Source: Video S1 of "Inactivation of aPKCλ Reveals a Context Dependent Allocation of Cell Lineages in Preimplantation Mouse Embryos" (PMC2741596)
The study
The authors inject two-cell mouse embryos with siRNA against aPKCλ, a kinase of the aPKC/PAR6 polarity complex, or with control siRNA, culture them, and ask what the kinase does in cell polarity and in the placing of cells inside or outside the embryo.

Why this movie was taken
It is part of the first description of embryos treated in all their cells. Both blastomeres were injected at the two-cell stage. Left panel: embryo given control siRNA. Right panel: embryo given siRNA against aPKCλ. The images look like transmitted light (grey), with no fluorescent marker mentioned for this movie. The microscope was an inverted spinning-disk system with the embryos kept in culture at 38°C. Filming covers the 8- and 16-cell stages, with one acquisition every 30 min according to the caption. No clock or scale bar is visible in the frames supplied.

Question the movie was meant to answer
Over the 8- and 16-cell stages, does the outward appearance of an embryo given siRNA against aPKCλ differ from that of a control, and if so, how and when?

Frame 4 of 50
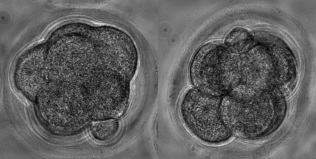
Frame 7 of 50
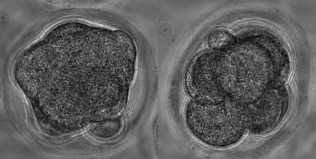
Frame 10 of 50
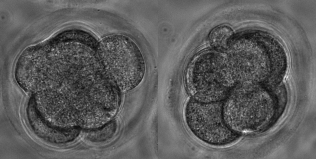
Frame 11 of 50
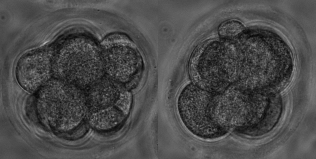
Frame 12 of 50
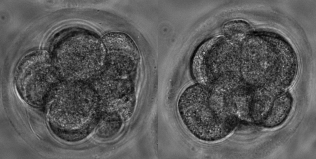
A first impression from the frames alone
Difference between treatments changes sign across division: the knockdown is slower before it and smoother after it. Frames: the control is well compacted in frames 7-9 while the knockdown embryo stays deeply lobed. After division the knockdown embryo goes from lobed to merged between frames 17 and 19 and overtakes the control. Inference: aPKCλ might matter differently for flattening before and after apical domains mature, or the siRNA depletes protein progressively. A simple lag explains the first half but does not by itself explain overtaking.

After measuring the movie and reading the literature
Kinase-depleted embryo compacts late, then becomes rounder
In this one pair of mouse embryos the one depleted of the kinase aPKCλ is lumpier than its control before the 8-to-16-cell divisions and rounder after them, but the late rounding is the paper's own result and the early delay is absent in the only other filmed kinase-depleted embryo.

Limits first. The sign change is seen in one pair of embryos, and the tests that would tie it to aPKCλ (many embryos aligned to their divisions, contact angles, protein level at the 8-cell stage) cannot be run here. In the one other filmed pair it is absent.

Mouse embryos compact at the 8-cell stage: cells flatten together until their borders vanish. They loosen to divide and compact again at 16 cells. The first reader saw the aPKCλ-depleted embryo lag before division and overtake after it.

In this pair the contour does that. In frames 4-9 the control is smoother in 6 of 6 frames (solidity 0.971 against 0.962) and its internal borders are fainter in 6 of 6. The two are alike while dividing. In frames 26-34 the knockdown is smoother in 9 of 9 (0.985 against 0.965), and in frames 36-50 in 15 of 15. The order survives five contour settings. Two results go against the reader: lasting overtaking begins near frame 24, not 17-19, and the internal borders do not become fainter than the control's until frames 36-50. After about frame 34 the control itself becomes lobed, which widens the gap. No constant time shift reconciles the two halves.

The halves have different standing. The late half is the paper's own: "very compacted aspect" at 16 cells, citing this movie, with circularity 0.82 against 0.71 in nine embryos each; Fig. 5B shows the same. It also holds at the end of S3 against S2 and in the fixed pair S4/S5, so in 3 of 3 movie pairs. The authors infer raised apical tension; the movie cannot test that.

The early half is present in 1 of 2 filmed knockdown embryos. In S3 the other one compacts fully before its first division (0.987-0.989; control S2 peaks at 0.986). Reaching that state before mitosis does not depend on the frame interval. Against my reading, the compacted 8-cell knockdown in Fig. 1D is more lobed than its control, so a mild early effect is not excluded. The paper reports normal 8-cell polarity markers; I found no 8-cell shape measurement.

The simplest account is a slow or younger embryo that divided before finishing compaction, followed by the known 16-cell rounding (about 0.75; inference). Catching up after division has precedent in embryos lacking Myh10. What remains new is one embryo's early lag; it is probably individual variation.

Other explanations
Real mild slowing of 8-cell flattening by depletion, then over-rounding (the reader's stage-dependent role): for, this movie and the Fig. 1D snapshot (2 of 3 live pairs lean this way); against, S3, and no aligned measurement; about 0.14.
Progressive loss of protein: siRNA given at 2 cells, the knockdown blot is only at blastocyst (Fig. 1C); it could delay the late effect but does not explain an early effect of opposite sign; about 0.05 for the whole reversal.
Pure developmental lag for the whole movie: against, no constant shift fits both halves; below 0.04. A lag for the first half only belongs to the best explanation.
Imaging artefact (focus, rotation, contour method): against, order stable over many frames and five contour settings; for, the internal-outline index does not reverse in frames 26-34; about 0.04.

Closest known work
Nearest: PMC2741596 (opened), the same movie; it reports the late rounding. Left over as new: only the early 8-cell difference in 1 of 2 filmed knockdown embryos, hence the sign change in one pair.
PMC8096435 (opened at passages): wild-type contact angles go from 87° to 147° in the 8-cell stage (23 embryos); mzMyh10 embryos compact weakly at 8 cells (121°) and reach wild-type level by the end of the 16-cell stage (148°). Same: early deficit made up after division. Different: another gene, no overtaking.
PMC5640629 (opened at passages): blebbistatin abolishes compaction but leaves apical polarity; Par proteins are said to restrain actomyosin. Fits later rounding; no aPKCλ depletion time course in the passages read.
PMC11520972 (opened at passages): Pard6b knockdown loses apical aPKC; no shape time course in the passages read.
PMC9174281 (not opened, abstract opening seen): compaction is delayed in asynchronous mouse embryos.

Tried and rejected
Otsu contour on each half leaked into the halo; replaced by a radial path tracer (17). Constant-lag test fails (25). Five opening radii and three outline scales tried (40): contour order robust; overtaking corrected from frames 17-19 to about 24; the outline index fails to reverse until frames 36-50. Two small upper cells in knockdown frame 1 seem to become one by frame 7 (26): reverted division or overlap in one plane, undecidable, not used. S4/S5 projected solidity 0.972-0.984 control, 0.992-0.993 knockdown depending on threshold (37). S2/S3 differ from S1 in imaging mode and pixel scale, so absolute solidity is compared only within that pair. Tests the claim needs but that cannot be run here: many embryos aligned to division, contact angles in 3D, protein level at 8 cells. Literature search, title and abstract only, found no report of an 8-cell delay after aPKCλ loss.

